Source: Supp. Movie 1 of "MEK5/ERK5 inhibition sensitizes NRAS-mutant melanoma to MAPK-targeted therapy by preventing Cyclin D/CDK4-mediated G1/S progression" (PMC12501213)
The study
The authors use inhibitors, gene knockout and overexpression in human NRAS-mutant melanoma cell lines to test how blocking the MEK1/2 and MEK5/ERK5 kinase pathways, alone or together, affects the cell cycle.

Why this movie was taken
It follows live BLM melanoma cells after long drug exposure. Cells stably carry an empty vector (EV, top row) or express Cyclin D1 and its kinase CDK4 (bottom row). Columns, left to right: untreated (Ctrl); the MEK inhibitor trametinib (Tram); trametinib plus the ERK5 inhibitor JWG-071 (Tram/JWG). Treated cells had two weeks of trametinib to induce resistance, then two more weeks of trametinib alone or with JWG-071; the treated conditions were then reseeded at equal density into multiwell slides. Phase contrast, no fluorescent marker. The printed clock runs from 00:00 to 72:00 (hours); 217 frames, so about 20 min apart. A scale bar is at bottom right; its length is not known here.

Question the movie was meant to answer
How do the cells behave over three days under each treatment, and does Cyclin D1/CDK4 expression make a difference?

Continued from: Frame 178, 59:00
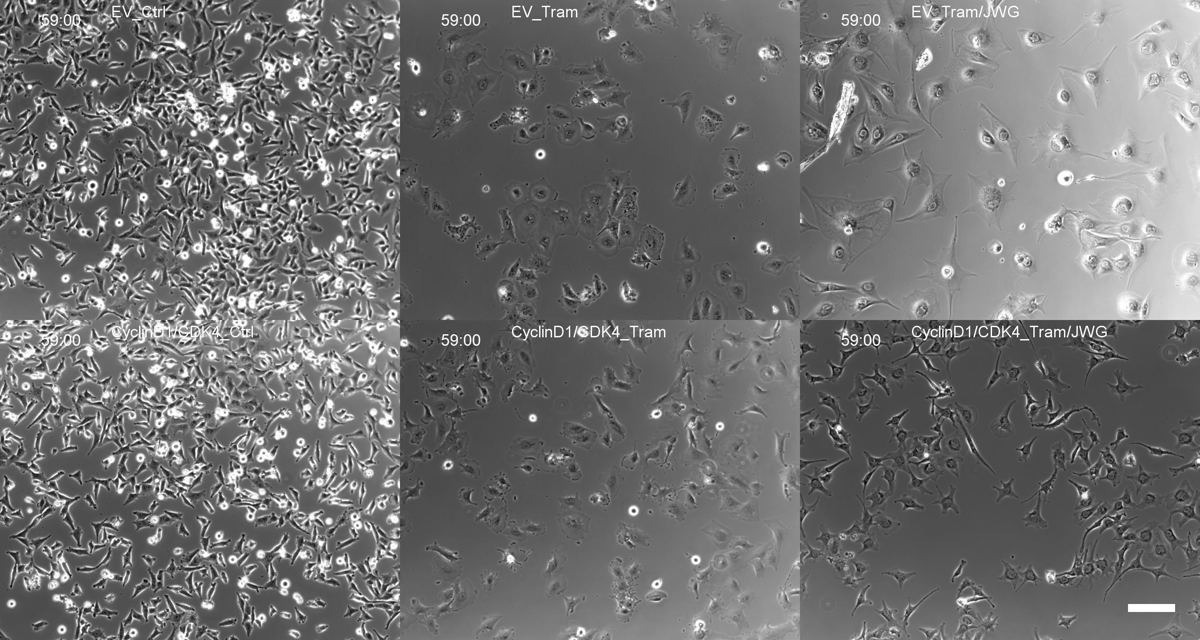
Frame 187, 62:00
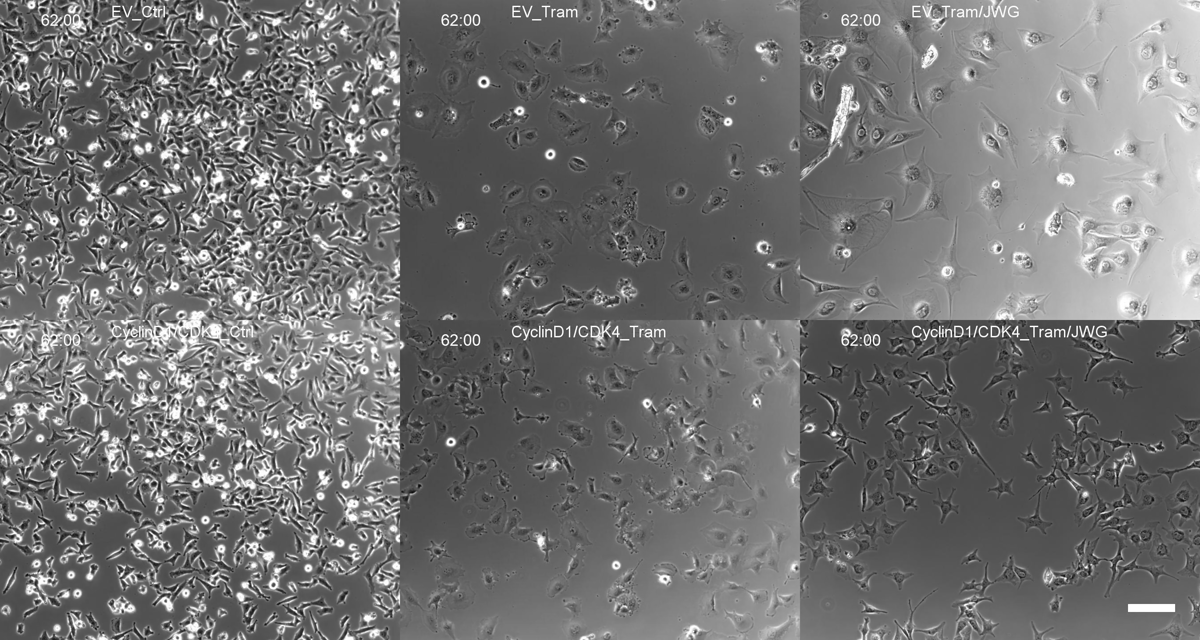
Empty-vector cells on trametinib again show signs of a leaky arrest: several new round cells appear by 62:00, and a side-by-side pair lies among the spread cells, as expected soon after division. One round cell, however, stays round for all three hours and drifts, so it is more likely loosely attached or stalled than in normal mitosis. Numbers are far below the untreated line but have about doubled since 00:00.

Cyclin D1/CDK4 cells on trametinib lose much of the rounding seen at 59:00. Two bright neighbours appear by 60:40 and mostly flatten by 62:00. Short rounding followed by respreading fits CDK4-driven mitosis better than lasting detachment, but daughters cannot be followed. With both drugs, these cells stay small and star-shaped, perhaps slightly denser where they gather.

The contracted empty-vector cell under both drugs turns duller and lumpy without dividing, while the thin process beside it draws back, so death becomes more likely. Its giant neighbours hold their places.

Untreated cells in both lines keep rounding and spreading, so crowding has still not stopped them.

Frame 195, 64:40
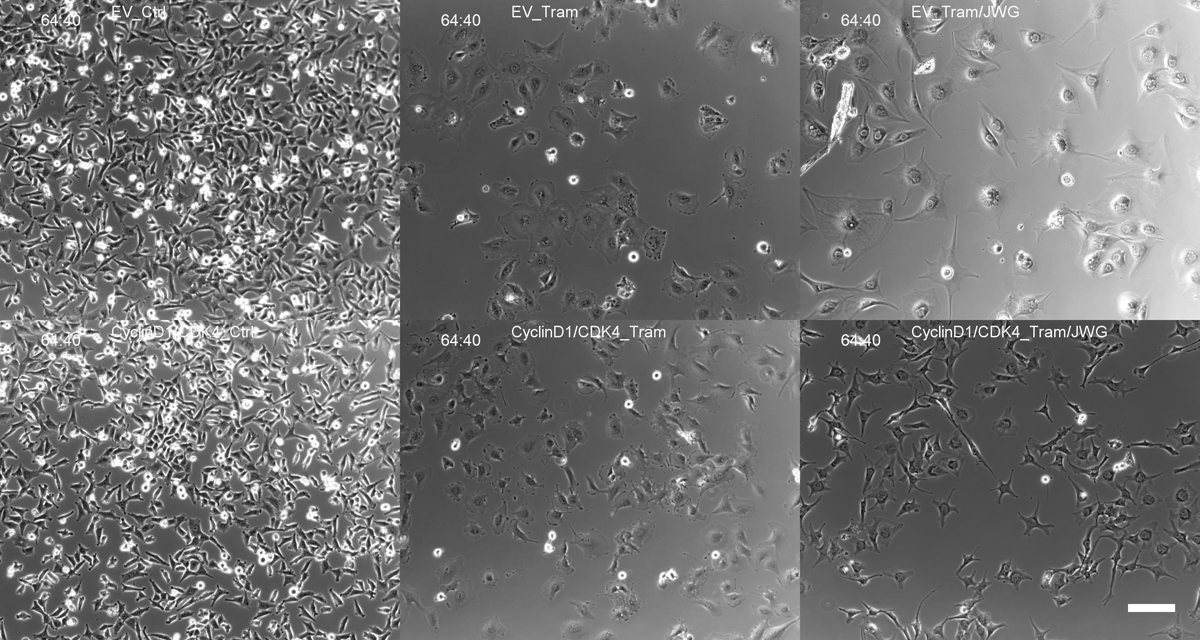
Trametinib-treated Cyclin D1/CDK4 cells round up in greater numbers again. By 64:40 compact bright cells and at least two touching doublets lie scattered among spread cells, while several that were round at 62:00 have left their places. This repeats the 59:00 pattern, and short rounding with pairs fits CDK4 driving G1 exit downstream of blocked MEK, though final daughters are not resolved. With both drugs, two of these cells round up anew, one around 63:00 and one by 64:20, amid small star-shaped neighbours. Mitotic entry is infrequent at any one time, yet the cells now cover nearly twice the area they did at 00:00, so such events add up.

Empty-vector cells on trametinib also look leaky: a round cell becomes a doublet at 62:20 and is gone from its place by 64:40. Another, round since at least 62:00, looks lumpy or two-lobed by 64:20, so delayed division is possible as well as stalling or death.

Under both drugs, the dull, contracted empty-vector cell is a compact sphere without daughters, and its giant neighbours hold position: the arrest persists. Untreated cells in both lines keep cycling despite crowding.

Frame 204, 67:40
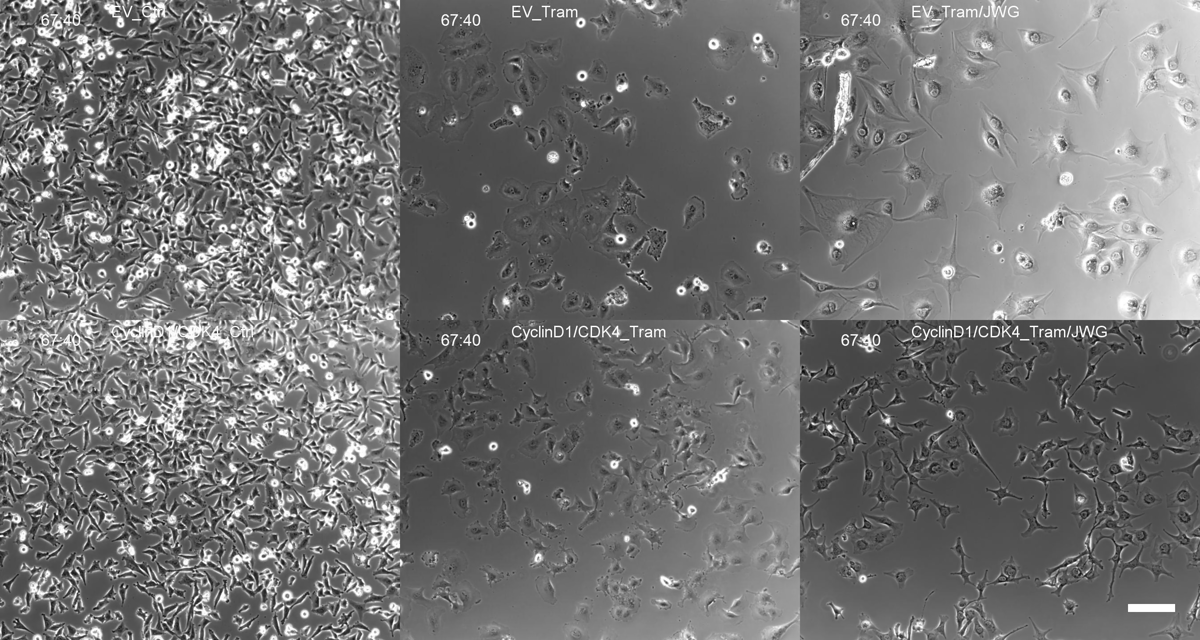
Trametinib-treated Cyclin D1/CDK4 cells keep turning over: few are round by 66:00, then a new set rounds by 66:40, and at 67:40 several doublets sit where spread cells were before. Because most of the cells round at 64:40 have left their places, brief mitoses driven by CDK4 below the MEK block remain the best reading. With both drugs, one of the two recently rounded cells has gone and a slender cell lies in its place, while new isolated cells round up elsewhere. Some cycling is likely, but numbers barely rise.

Empty-vector cells on trametinib also round more, including a tight group that appears around 66:40, so their arrest still leaks. The lumpy cell I thought might be dividing late is now a dull, granular sphere, which favours death.

Under both drugs, the compact empty-vector sphere turns paler and fuzzier without daughters, probably dying too. Its giant neighbours hold position and do not multiply. Untreated cells keep exchanging round and spread shapes in both lines.

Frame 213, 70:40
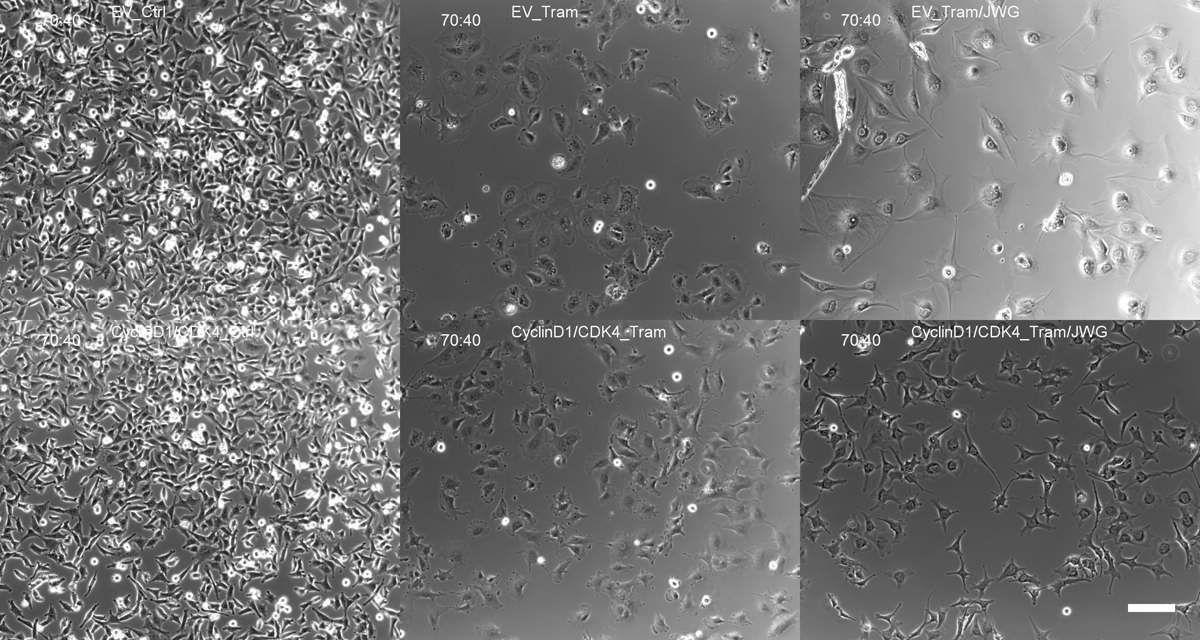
Slow, leaky cycling is clearest in empty-vector cells on trametinib. One cell stays round until about 69:40, is a bright elongated body at 70:00, and gives way to side-by-side spread cells by 70:40, as expected for cytokinesis and reattachment. Most of the round group from 66:40 also flattens among spread cells. MEK blockade therefore still permits some G1 exit, perhaps through ERK5. The granular sphere remains undivided.

Under both drugs, Cyclin D1/CDK4 cells complete a division in view: a slender cell is round at 68:00, a doublet by 68:40 and two slim daughters by 70:00, which separate afterwards. Another, bright at 67:40, breaks into smaller lumps and spread cells by 69:20, probably dividing too. A few others round up anew. This is what CDK4 acting on RB below both blocked kinases should allow, and the population is now close to twice its starting density. On trametinib alone, these cells keep exchanging round and spread shapes, but at least one stays round throughout, so not all this rounding is brief mitosis.

Empty-vector giants on both drugs stay in place without multiplying, and the pale sphere persists without daughters. Untreated cells remain mitotically busy despite crowding.

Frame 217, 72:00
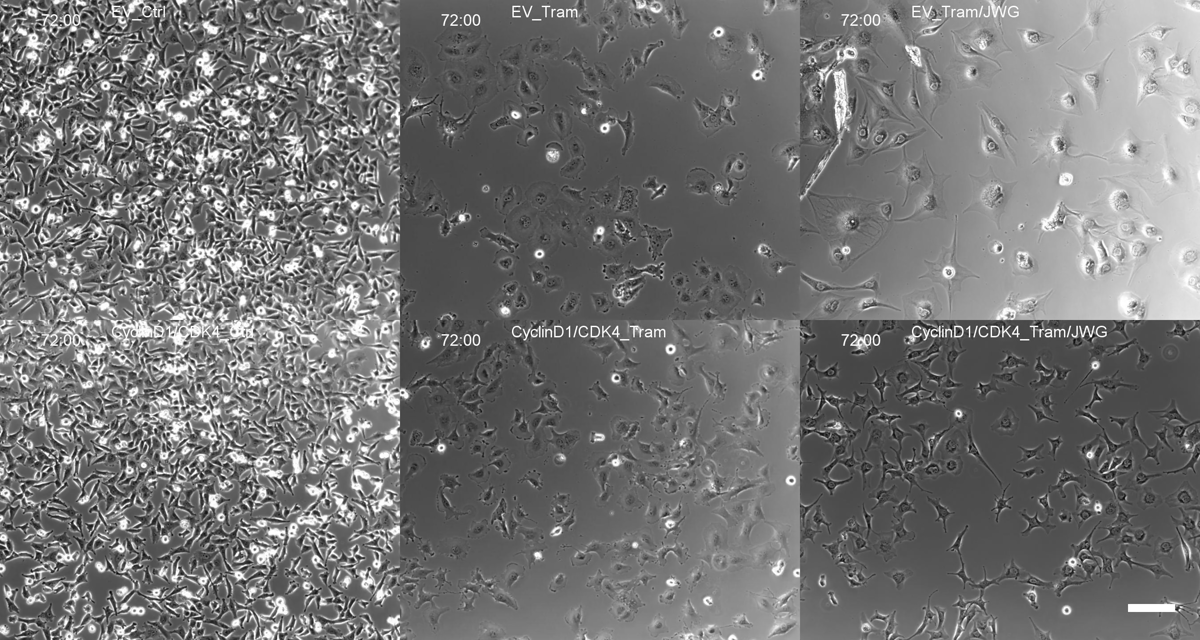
All three partly cycling drug-treated populations show probable divisions in these last 80 minutes. On trametinib, an empty-vector cell round at 70:40 becomes a doublet by 71:20, and compact spread cells occupy its place by 72:00, as expected for cytokinesis and reattachment. A Cyclin D1/CDK4 cell on trametinib follows similar steps, elongating, turning lumpy, then losing its brightness. With both drugs, a Cyclin D1/CDK4 cell looks two-lobed by 71:40 and is flattening at 72:00, though another stays round throughout.

Empty-vector giants on both drugs end as they began: huge, mostly in place and without visible net growth. Untreated cells keep turning over rounded cells in a nearly full layer.

Over three days, empty-vector cells on trametinib more than doubled, so MEK blockade alone leaves leaky cycling, while added ERK5 inhibition goes with near-complete arrest. Cyclin D1/CDK4 cells roughly tripled on trametinib and nearly doubled under both drugs, staying smaller and motile, probably through RB phosphorylation; none approached untreated growth. CDK4 activity and senescence are not measured here.

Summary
Mutant NRAS drives ERK1/2, which sustains Cyclin D1; with CDK4 it phosphorylates RB and lets cells leave G1. Both untreated lines behaved that way: compact, scattered cells at 00:00 filled nearly the whole field by 72:00, rounding and dividing despite crowding. The Cyclin D1/CDK4 controls started sparser and drew level by 36:00, so at most a small advantage is possible without drug. On trametinib, empty-vector cells began sparse and flat but more than doubled, with ordinary quick divisions (three in one cluster at 37:00 to 38:40; a doublet at 71:20), so MEK blockade leaked. With JWG-071 added, empty-vector cells were enlarged from the start, stayed mostly in place and showed no net gain; a few rounded without producing daughters. Cyclin D1/CDK4 cells under both drugs stayed smaller and motile and divided in view throughout (02:40 to 06:00, 36:00 to 41:00, 68:00 to 70:00), nearly doubling in density. On trametinib alone, this line roughly tripled, with rounding turning over continually.

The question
The movie largely answers it. Untreated cells proliferate strongly, trametinib slows them, and both drugs stop visible growth of empty-vector cells (compare 00:00, 36:00 and 72:00). Cyclin D1/CDK4 makes its clearest difference under both drugs: cells are smaller, mobile and nearly doubled, while empty-vector giants do not increase. That brings growth close to that of empty-vector cells on trametinib alone, as expected if ERK5 inhibition removes the remaining G1 drive and CDK4 replaces it. On trametinib alone the transgene adds less, since empty-vector cells gain too. The companion movie points the same way: on trametinib, MEK5-knockout cells with empty vector stay sparse and flat, whereas those with Cyclin D1/CDK4 fill the field. Growth remains well below untreated in all drugged fields. One field per condition, unequal starting densities in the controls, migration and mostly unresolved lineages limit the comparison. RB phosphorylation, CDK4 activity and senescence were not measured.

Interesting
First, empty-vector giants under both drugs stay enlarged, yet some still move and remodel: one crawls with a long trailing process before rounding at 23:00. Growth may have continued without division, giving senescent or polyploid cells; in other cells, G1 arrest allows such overgrowth and mTOR inhibition limits it [PMC10659931]. I am confident of the size and lack of increase, not the cause. Test DNA content, EdU, senescence-associated β-galactosidase, and whether mTOR inhibition limits size or drug washout restarts cycling.

Second, doubly treated Cyclin D1/CDK4 cells are small, with slender and star-shaped forms mixed from 00:00 onwards. The difference from empty-vector cells is clear; its cause could be cycling, drug selection or a changed melanoma state. Track single cells, stain differentiation markers, and induce wild-type or kinase-dead CDK4 acutely.

Third, some empty-vector cells round for many hours without daughters. One on trametinib stays round from 03:00 to about 37:00, then turns granular. One under both drugs contracts from a star by 52:00, is briefly two-lobed at 57:20 to 58:00, becomes a single sphere again, then pales. Failed mitosis, failed adhesion or slow death are possible; I lean toward death, perhaps after a failed division. Image H2B with a caspase-3/7 reporter, and stain phospho-histone H3.

